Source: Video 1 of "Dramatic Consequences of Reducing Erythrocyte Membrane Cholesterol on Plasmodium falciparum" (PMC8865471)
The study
The authors lower the cholesterol of the red blood cell membrane with methyl-β-cyclodextrin (MβCD) and examine what this does to blood-stage malaria parasites, using live imaging, electron microscopy and antimalarial compounds.

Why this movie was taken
To watch late-stage parasites (trophozoites) live after treatment. Infected human red cells on poly-L-lysine-coated dishes were given 5 mM MβCD for 30 min, washed, then filmed by fluorescence microscopy. Line NF54 RhopH2/EXP2: red, EXP2-mRuby, the parasitophorous vacuolar membrane around the parasite; green, RhopH2-mNeonGreen, which marks the parasite (rhoptries in schizonts; also the red cell membrane in earlier stages); blue, WGA-Alexa 350, the red cell membrane. Single merged view. The stated timing (4 s interval, 20 min, 93 frames) is not self-consistent; no clock or scale bar is visible.

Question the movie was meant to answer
What happens to the parasite, its surrounding vacuolar membrane and the host red cell after MβCD treatment, and over what time?

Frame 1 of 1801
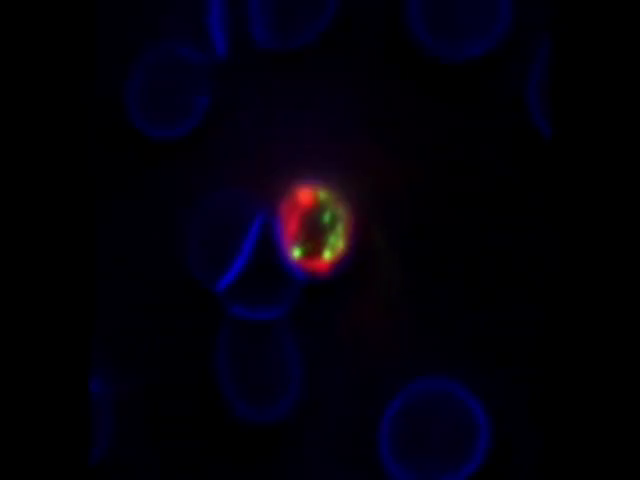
One human red cell carries a late-stage *Plasmodium falciparum* parasite among uninfected neighbours, which show only WGA-labelled rims, brightest where two membranes meet or lie edge-on. The parasite normally lives behind two host-facing barriers: the parasitophorous vacuolar membrane (PVM), where EXP2 forms a nutrient pore and, with PTEX, the channel for protein export, and outside it the red cell membrane with its spectrin-actin skeleton. Cholesterol helps set the packing and mechanics of the red cell membrane, and MβCD has already drawn some of it out; the movie asks whether the host cell can still hold its parasite.

At this point the parasite is still enclosed. EXP2 borders it unevenly, with a thick band along one flank, a patch at one end and a bright focus at the other, so the PVM is present but perhaps folded or locally expanded. RhopH2 lies in puncta and along the opposite flank; in late trophozoites studied elsewhere such puncta are probably nascent rhoptries [PMC8989874], so this parasite may be nearing schizogony. The dark centre is probably the food vacuole, though nothing here marks it.

WGA surrounds the parasite just outside EXP2, bright against the pale neighbouring cell and much fainter on the free side, so the parasite has its own red cell membrane. Almost no host cytoplasm shows between them in this optical section. The infected cell is about as large as several uninfected cells, so its tight fit reflects a parasite filling its host rather than a visibly shrunken host.

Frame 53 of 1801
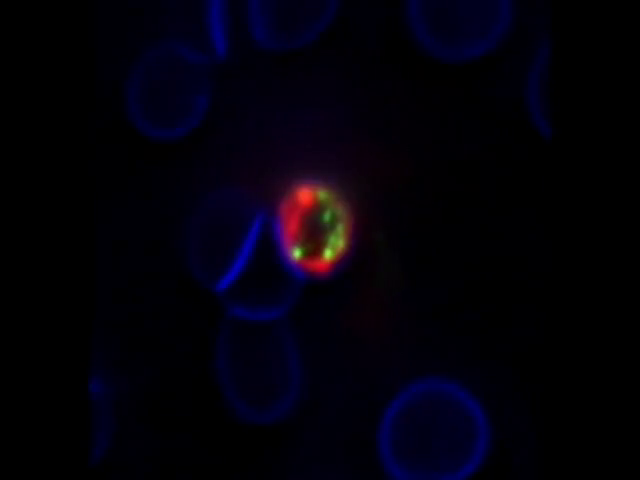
The infected cell holds steady over this interval: the parasite stays enclosed, with no sign of host rupture or parasite exit. The EXP2-bearing PVM keeps its thick flank and bright focus, the RhopH2 puncta keep their places relative to one another, and WGA still follows the parasite closely. Uninfected neighbours also keep their outlines.

Each picture is held for 50 frames, so this interval brings just one new acquisition, somewhere between 4 and about 33 seconds after the first depending on which stated timing is right. The stillness therefore shows only that the cholesterol-depleted host is not collapsing from one acquisition to the next. It does not show that the membrane is stable, because slow changes in tension or skeletal attachment could build without altering these markers. The faint EXP2 haze outside the cell does not spread, giving no evidence of active leakage.

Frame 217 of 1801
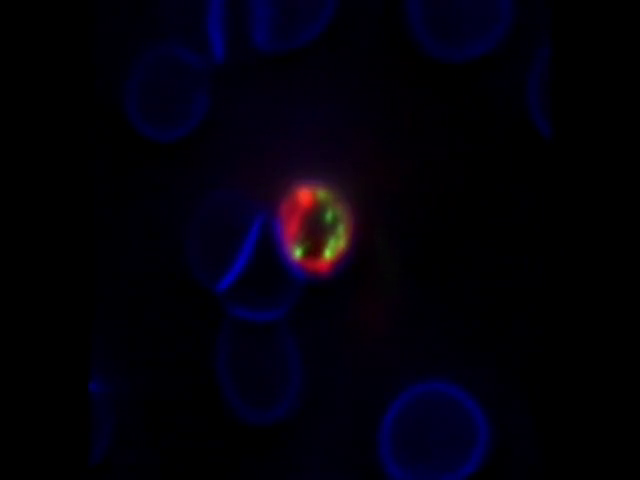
The parasite and its vacuole still hold their arrangement, with no visible rupture, expulsion or spread of EXP2. The EXP2-bearing PVM keeps its thick flank and bright end focus, and the RhopH2 puncta stay in place; their slight dimming is no more than bleaching or focus drift would give. The interval brings three new acquisitions, between about 12 seconds and 1.7 minutes, so any loss of membrane integrity is either slow or has not been triggered yet. A WGA-bright edge in the distant cell cluster shifts slightly, without any cell there losing its outline.

WGA is bright on the flank facing the pale cell and faint on the far side, but it does continue round that far side, just outside EXP2. The parasite therefore still lies inside its own red cell, whose membrane is pressed into the pale neighbour; the pale cell is a neighbour rather than the host. A faint rim in one optical section cannot exclude a small opening.

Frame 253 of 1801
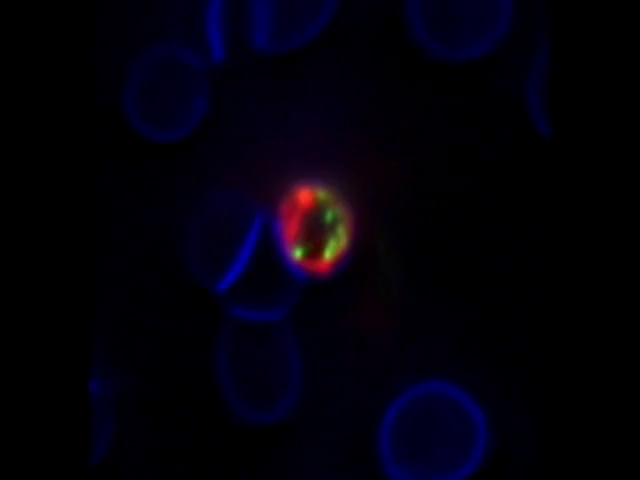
The infected cell did not visibly change. The parasite remains in place, its EXP2-bearing PVM keeps the thick flank and end focus, and the RhopH2 puncta hold their positions, so neither the vacuole nor the parasite is being remodelled on this scale. The interval brings only one new acquisition, so this adds little evidence that the cholesterol-depleted membrane is stable.

The steady cell contacts fit the parasite having its own host membrane. The pale cell beside it has bright WGA along three borders: against one red cell, against another, and against the infected cell. The first two are paired membranes and the third is about as bright, as expected where the infected cell's membrane is pressed against its neighbour's. The free side of the infected cell, where only one membrane lies, is fainter.

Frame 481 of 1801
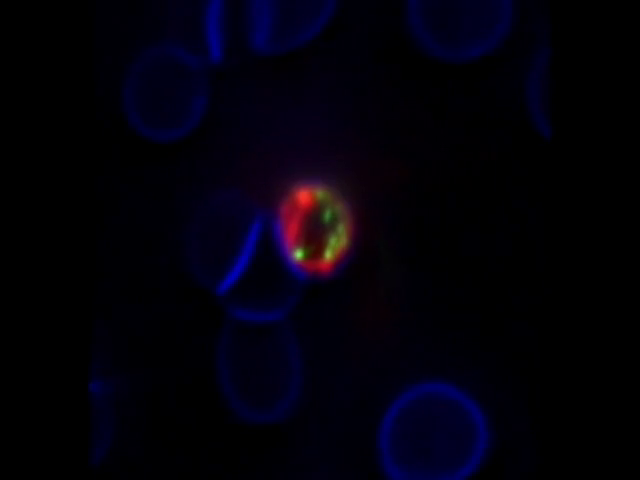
The infected cell again shows no visible breakdown: the EXP2-bearing PVM keeps its thick flank and end focus, the RhopH2 puncta hold their places, and WGA still lines the side facing the pale cell. The interval brings four new acquisitions, between about 16 seconds and 2.2 minutes depending on which stated timing is right. EXP2 and RhopH2 both dim by a small, steady amount from one acquisition to the next while WGA does not, which fits bleaching rather than loss of protein.

The persistence of EXP2's uneven distribution is informative. In a smooth, fluid membrane, a local excess of a mobile protein should tend to even out over minutes. The thick flank and end focus may therefore be extra folded or stacked PVM, or EXP2 held in place, although a smooth PVM sloping through the focal plane would also look broad. In natural egress studied elsewhere, the vacuole rounds up and its membrane breaks before the host membrane opens [PMC11731718]; neither step is visible here.

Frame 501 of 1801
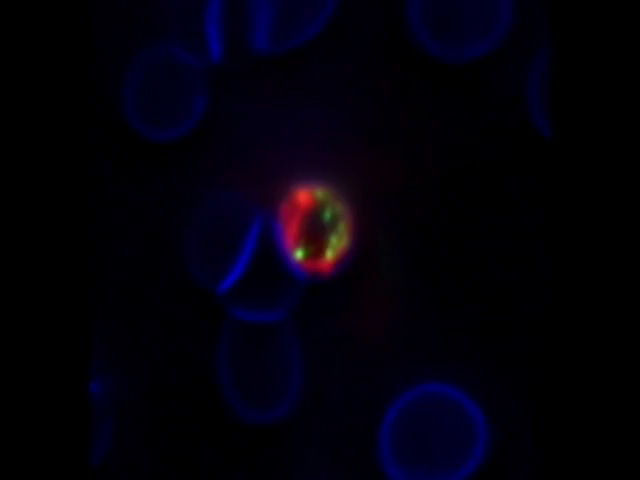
The infected cell did not visibly change. The parasite stays in place inside its EXP2-bearing PVM, the RhopH2 puncta keep their positions, and WGA still lines the side facing the pale cell. The interval brings only one new acquisition, so it shows no sudden rupture or expulsion but says almost nothing about slower weakening of the cholesterol-depleted host membrane. The faint EXP2 haze away from the parasite varies slightly without spreading from it, so it is no evidence that the vacuole is leaking.

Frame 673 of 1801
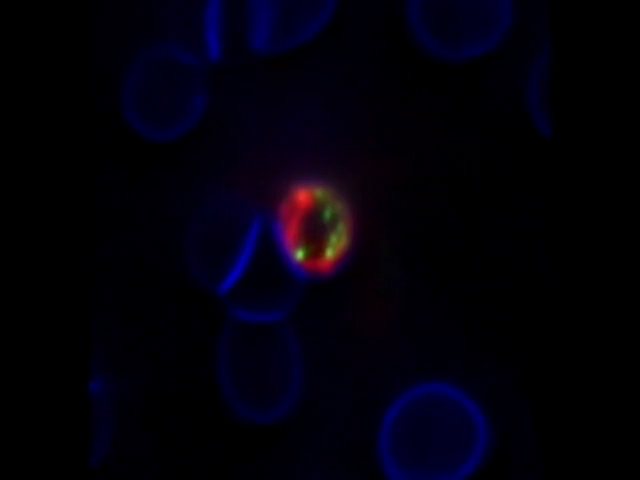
The host still holds its parasite: EXP2 keeps its thick flank and end focus, the RhopH2 puncta keep their arrangement, and WGA still lines the contact with the pale cell. Three more acquisitions have passed, between about 12 seconds and 1.7 minutes. The movie is now more than a third over without a visible rupture, so MβCD has not set off rapid expulsion in this cell during filming.

The parasite is not quite static, however. Compared with the start, its EXP2 and RhopH2 patterns have turned together by about 5 degrees, while distant red cells stay put. The parasite and its PVM are therefore slowly rolling as one unit. The pale neighbour's other contacts have also slid a little, so a neighbour easing past the infected cell could be rolling it; the faint, smooth host rim cannot show whether the host turns too.

The markers also limit what intactness means here. WGA binds surface sugars, mainly on glycophorins, so the continuing rims show that membrane remains but cannot exclude small pores or haemoglobin loss. Likewise, EXP2 staying around the parasite argues against gross PVM breakdown, but not against a small leak.

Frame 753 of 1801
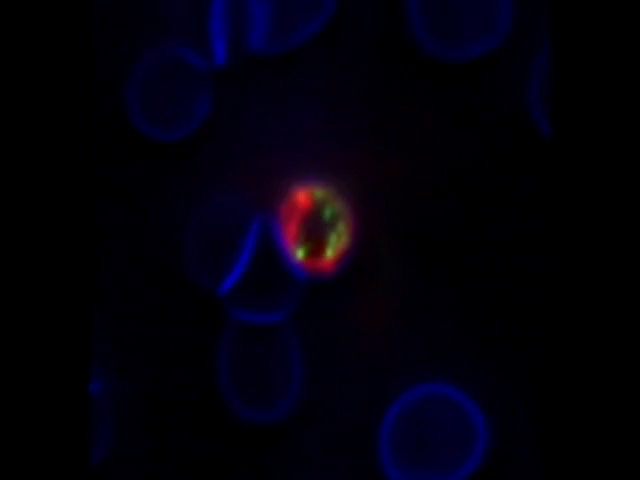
The infected cell did not visibly break down: EXP2 keeps its thick flank and end focus, the RhopH2 puncta keep their arrangement, and WGA still lines the contact with the pale cell. The interval adds two acquisitions without rupture or expulsion, while the slow turn of the parasite with its PVM continues.

The clearest movement is among the uninfected cells. One red cell moves toward the cluster beside it by about 5% of its diameter, nearly all in a single step, and the edge-on membrane next to it shifts the same way by a similar amount, while the parasite and the other cells stay put, so stage drift cannot explain it. The two probably touch and are loosely attached, so slow fluid flow or relaxation of a weak contact with the dish could move them together. The moving cell keeps a closed WGA outline and its size, giving no sign of shrinkage or lysis.

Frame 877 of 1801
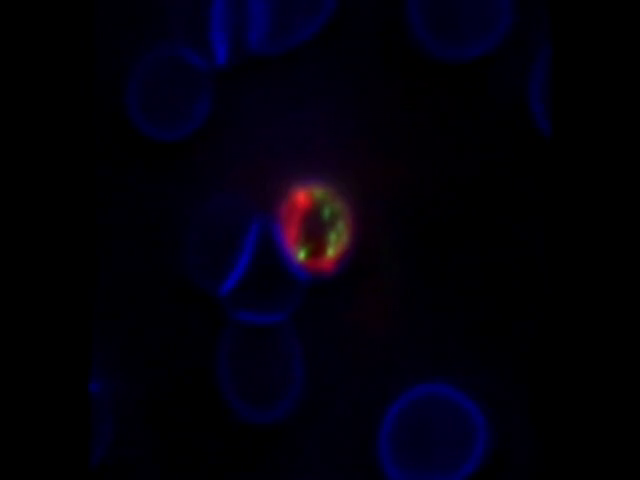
The host still holds its parasite: the EXP2-bearing PVM keeps its thick flank and end focus, and WGA still lines the contact with the pale cell. Two more acquisitions pass, bringing the movie almost to its midpoint. The EXP2 and RhopH2 patterns have now turned together by about 8 degrees since the start, so the parasite and PVM go on rolling slowly as one unit. Because MβCD was washed out before filming, extraction has presumably largely stopped, but a weakened membrane could still fail late.

RhopH2 in the host membrane is not visible, although in ring-stage cells it dots the red cell rim. The earlier membrane pool has probably become too faint beside the newly made protein in the parasite; work elsewhere finds the strongest RhopH2 signal in developing rhoptries by the schizont stage [PMC8989874].

The uninfected cell that moved earlier now nearly holds its position, so that shift was brief, as expected of a loose contact settling.

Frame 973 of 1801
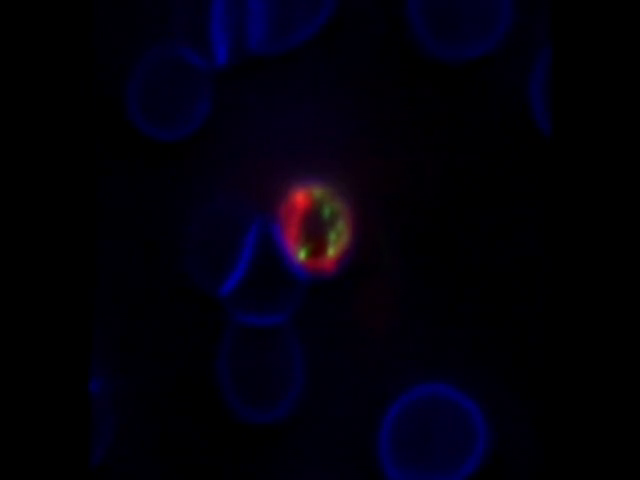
The host still encloses its parasite: EXP2 borders it with its thick flank and end focus, the RhopH2 puncta keep their arrangement, and WGA still lines the contact with the pale cell. Two more acquisitions pass without rupture or exit, taking the movie just beyond its midpoint. The uninfected neighbours keep closed outlines, though the pale cell's contacts go on sliding very slightly.

The slow turn of the parasite with its PVM has reached about 9 degrees, and the parasite's overall shape has not changed. It has not rounded up, as the vacuole does before natural egress elsewhere [PMC11731718]. A host that simply resists cholesterol loss and one that is slowly weakening would look alike with these markers.

Nor does the fixed pattern show that the parasite is alive. Over minutes, a healthy late-stage parasite would probably not visibly rearrange EXP2 or its rhoptries, so a stalled or dying one could look much the same.

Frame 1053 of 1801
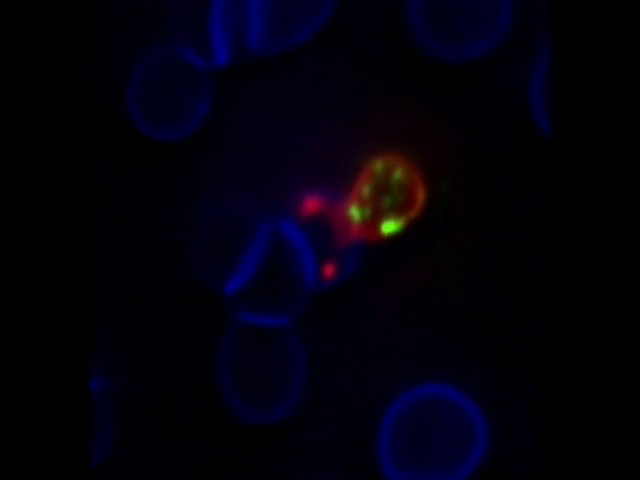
The host cell is now expelling its parasite whole, through a narrow opening on the side away from the pale cell. One acquisition catches the parasite half out and pinched into an hourglass; the next shows it almost wholly outside. Each step therefore took less than one acquisition interval, between 4 and about 33 seconds. The squeezed shape suggests that the cholesterol-depleted membrane gave way locally, and tension in host membrane and skeleton, or internal pressure, drove the parasite out. No separate merozoites scatter, unlike natural egress.

The parasite seems to slip ahead of its PVM. In the half-out state about three quarters of the RhopH2 signal is already outside but only about a fifth of EXP2, unless the colours were exposed at slightly different moments. EXP2 then rims the expelled parasite with about two thirds of the signal, so much of the PVM probably follows it, while two EXP2 foci stay in the host, where the bright end focus and the opposite patch sat before. They are perhaps torn PVM or its extensions. The total EXP2 signal hardly changes, so it is divided rather than released.

WGA outlines the emptied host but not the parasite. The pale neighbour, until now indented by the infected cell, begins to bulge toward it as the parasite leaves.

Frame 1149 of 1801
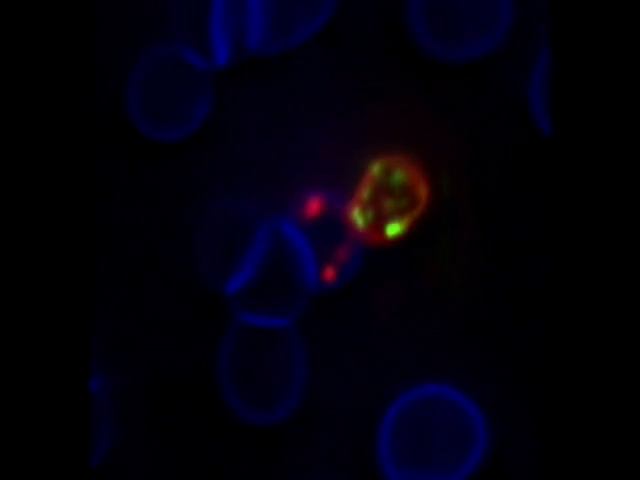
The parasite finishes leaving and comes to rest just outside the host, apparently still joined to it. The broad wedge of EXP2 at the exit gives way in one step to a thin, uneven strand running from the parasite's base to one of the EXP2 foci in the host. This is probably PVM, or one of its extensions, drawn out as a tether when the parasite slipped free; a torn remnant lying in line would look similar. The parasite shifts slightly outward, by about 3% of its length, and its RhopH2 puncta rearrange a little, as a small turn or relaxation of shape would produce. About three quarters of the EXP2 signal now lies with the parasite.

Only this one new acquisition falls in the interval, so it cannot yet show whether the driving force is spent. EXP2 still rims the parasite and no merozoites scatter. The emptied host keeps a closed-looking WGA outline rather than fragmenting: it is about as long as the infected cell was, but narrower where the neighbour bulges into it. Whether its opening resealed is unclear.

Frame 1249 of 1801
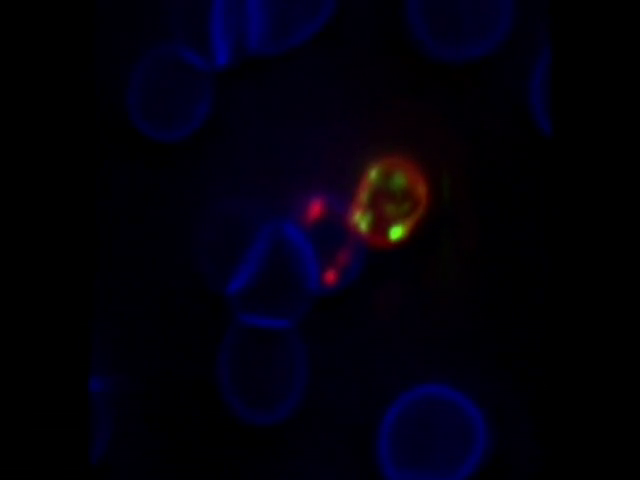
The expelled parasite stays parked beside its emptied host, with no further ejection and no recoil into the cell. The EXP2 strand keeps its length from the parasite's base to the host focus, so if it is a PVM tether, it is neither retracting nor breaking at this stage.

The parasite, both host EXP2 foci and the neighbouring pale cell edge the same way by a very small amount, about 3% of the parasite's length, while distant red cells stay put. This suggests the group is loosely coupled and nudged together, by flow or settling, but the shift is too slight to prove that the strand carries force.

EXP2 still borders the parasite, the RhopH2 puncta keep their arrangement, and no merozoites scatter, so leaving the host has not visibly triggered PVM breakdown or parasite disintegration. The host also keeps its WGA outline without shrinking or fragmenting. Its membrane may have closed around the exit or stayed open there; these markers cannot tell which, nor whether the parasite is still alive.

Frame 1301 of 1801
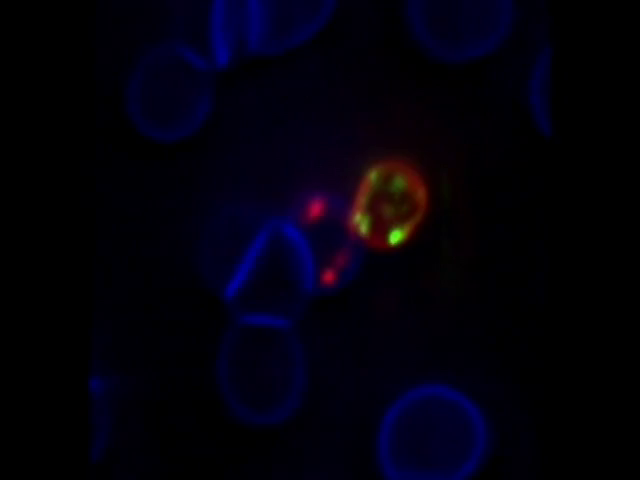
The expelled parasite settles a little along the side of its emptied host, with no further ejection, no recoil and no merozoite release. EXP2 still rims it and the RhopH2 puncta keep their arrangement. Over two acquisitions it moves by about 3% of its length in the direction the group was already drifting, while the two EXP2 foci in the host hardly move. The parasite is therefore not firmly fixed to the dish, and its link to the host is loose enough to let it slide a little on its own. The EXP2 strand toward the host focus changes length by too little to detect and does not break.

The pale neighbour eases very slightly away from the host in the same interval, by less than the parasite moves. Its WGA also becomes sharper on its far side, so a small tilt or focus change contributes to what is seen there.

The host's faint WGA outline persists, so its membrane has not visibly fragmented.

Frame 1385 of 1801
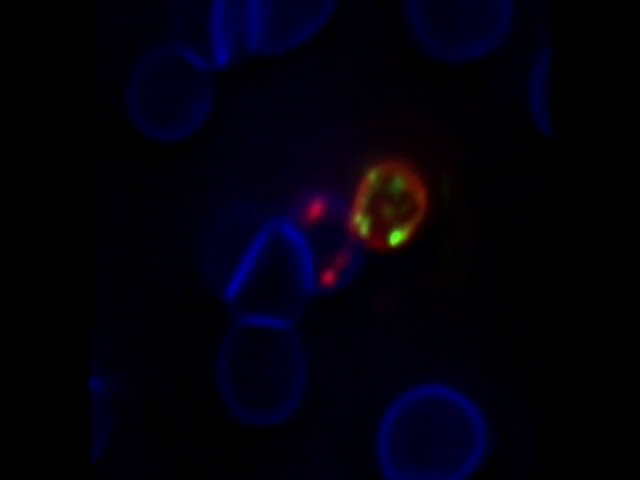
The expelled parasite and emptied host did not visibly change. EXP2 still rims the parasite, the RhopH2 puncta keep their places, and no merozoites appear. Only one new acquisition falls in this interval, and the parasite, the host foci and the neighbour's lower contact continue to drift together by less than 1% of the parasite's length.

The EXP2 left behind keeps its place in the host. Both foci sit at the host's edge, and WGA signal overlaps the one farther from the strand. Since the exit the foci have moved only by slow drift with the group, whereas a small vesicle floating free in the host's interior should jitter visibly between acquisitions. They also lie where the bright end focus and opposite patch sat while the parasite was enclosed. The remnants are therefore probably attached to the host membrane or its skeleton, as PVM extensions might be if they were anchored there before the parasite left. Tubular PVM extensions carrying EXP2 are known in a related malaria parasite [PMC4518229]. Overlap in a single optical section cannot prove that contact.

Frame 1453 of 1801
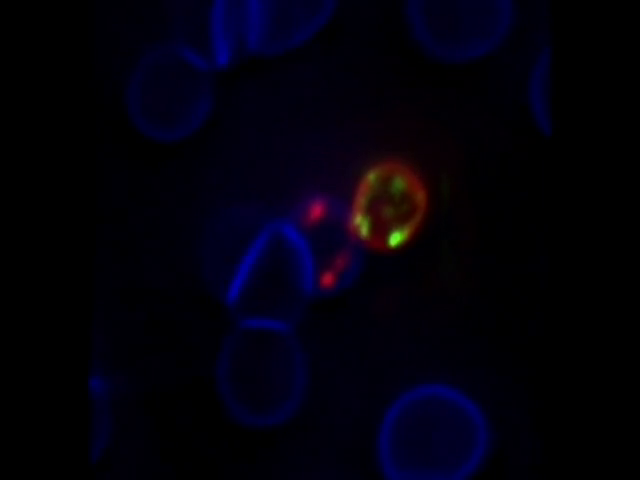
The expelled parasite stays parked and rimmed by EXP2, with its RhopH2 puncta in the same arrangement and no merozoites, while the red cells it left behind are still settling slightly. The pale neighbour and the uninfected cell below it ease a little farther from the parasite. The neighbour's straight contact with the faint cell on its other side also bows gently, so its membrane is probably adjusting as loads across the cluster change. Distant cells at the far edge of the cluster stay put, which argues against simple stage drift.

Both host EXP2 foci move by a similarly tiny amount in the same direction, and the parasite follows by about half as much. This fits remnants fixed to the host membrane, with the host carried by its neighbours and the parasite only loosely linked to it. Earlier the parasite slid while the foci held, so neither is firmly anchored to the dish. The strand gives no sign of pulling the parasite back, and all these shifts are close to the detection limit.

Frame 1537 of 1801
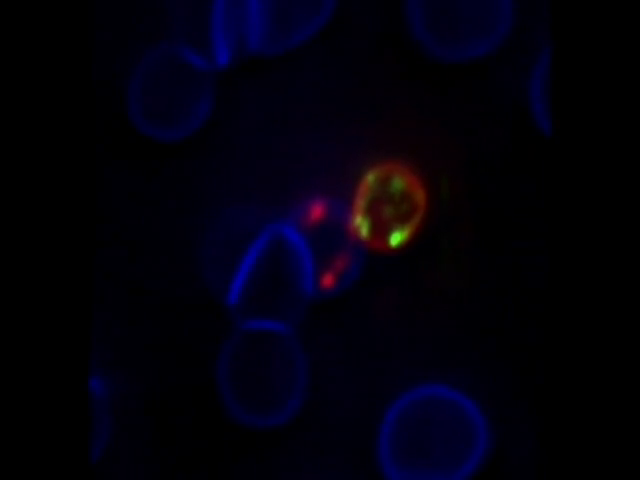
The expelled parasite still shows no sign of disintegrating or of beginning normal egress. EXP2 rims it without a new gap, the RhopH2 puncta keep their arrangement, and no merozoites separate. Retained puncta argue against wholesale loss of parasite contents, but they cannot exclude a leaky plasma membrane. Outside its host, the parasite probably faces sodium-rich, potassium-poor medium, and EXP2 normally forms a pore for small solutes, so a surviving PVM would offer little protection from that ionic change. Any resulting stress is invisible with these markers.

The host keeps its WGA outline, both EXP2 foci and the strand, so it is neither fragmenting nor drawing the parasite back. The pale neighbour, the cell below it and the host's EXP2 foci shift very slightly together in this single new acquisition, and the neighbour's far contact stays gently bowed. This is probably continued settling of loose contacts, with too little movement to indicate another release of force.

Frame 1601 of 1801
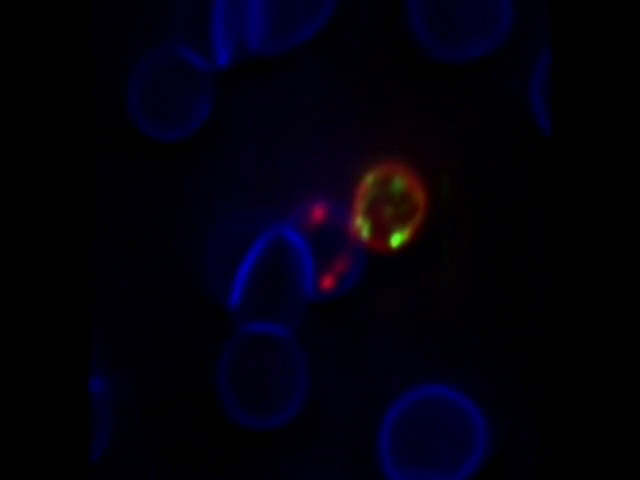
The expelled parasite and its host show no new biological step: EXP2 still rims the parasite, the RhopH2 puncta keep their arrangement, and no merozoites separate. Both EXP2 foci and the strand persist in the host, as expected of membrane-held protein rather than a soluble leak, which should have dispersed by now.

The host's EXP2 foci, the pale neighbour and the cell below go on shifting together by a very small amount, in the same direction as before, while the faint cell beyond the neighbour and the distant cluster stay put. The parasite follows by about a third to a half as much. The host and these two neighbours therefore probably still adhere to one another, and weak flow or settling of the whole group explains the movement. The strand follows without visibly stretching, so it gives no evidence of a taut tether.

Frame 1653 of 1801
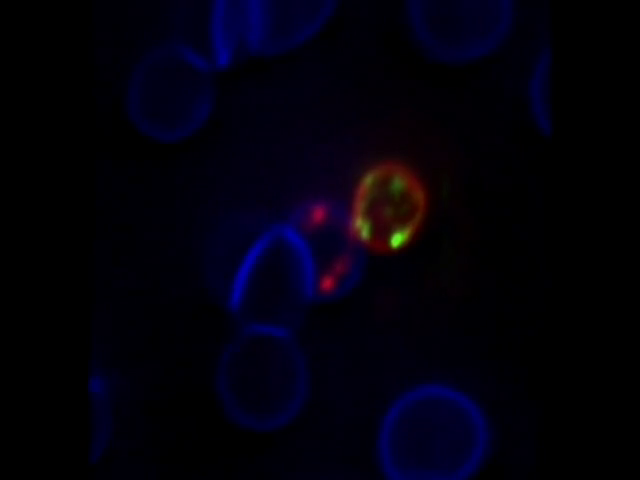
The expelled parasite and its emptied host remain at rest: EXP2 still rims the parasite, the RhopH2 puncta hold their arrangement and no merozoites separate. The change is between two uninfected cells. In the one new acquisition, the contact between the pale neighbour and the cell below it tilts slightly and loses a little WGA signal at one end while gaining some at the other. The cells are probably rocking on a weak adhesion, although a small tilt out of focus would also thin the paired-membrane signal at one end. Both outlines persist, so there is no sign of lysis.

The EXP2 strand in the host looks slightly more beaded, with a second spot near the main focus. A slack membrane tube can break into beads, and separate PVM fragments lying in line would look alike; the change is close to focus variation. Both foci stay at the host's edge, so this adds no evidence that a tether is pulling.

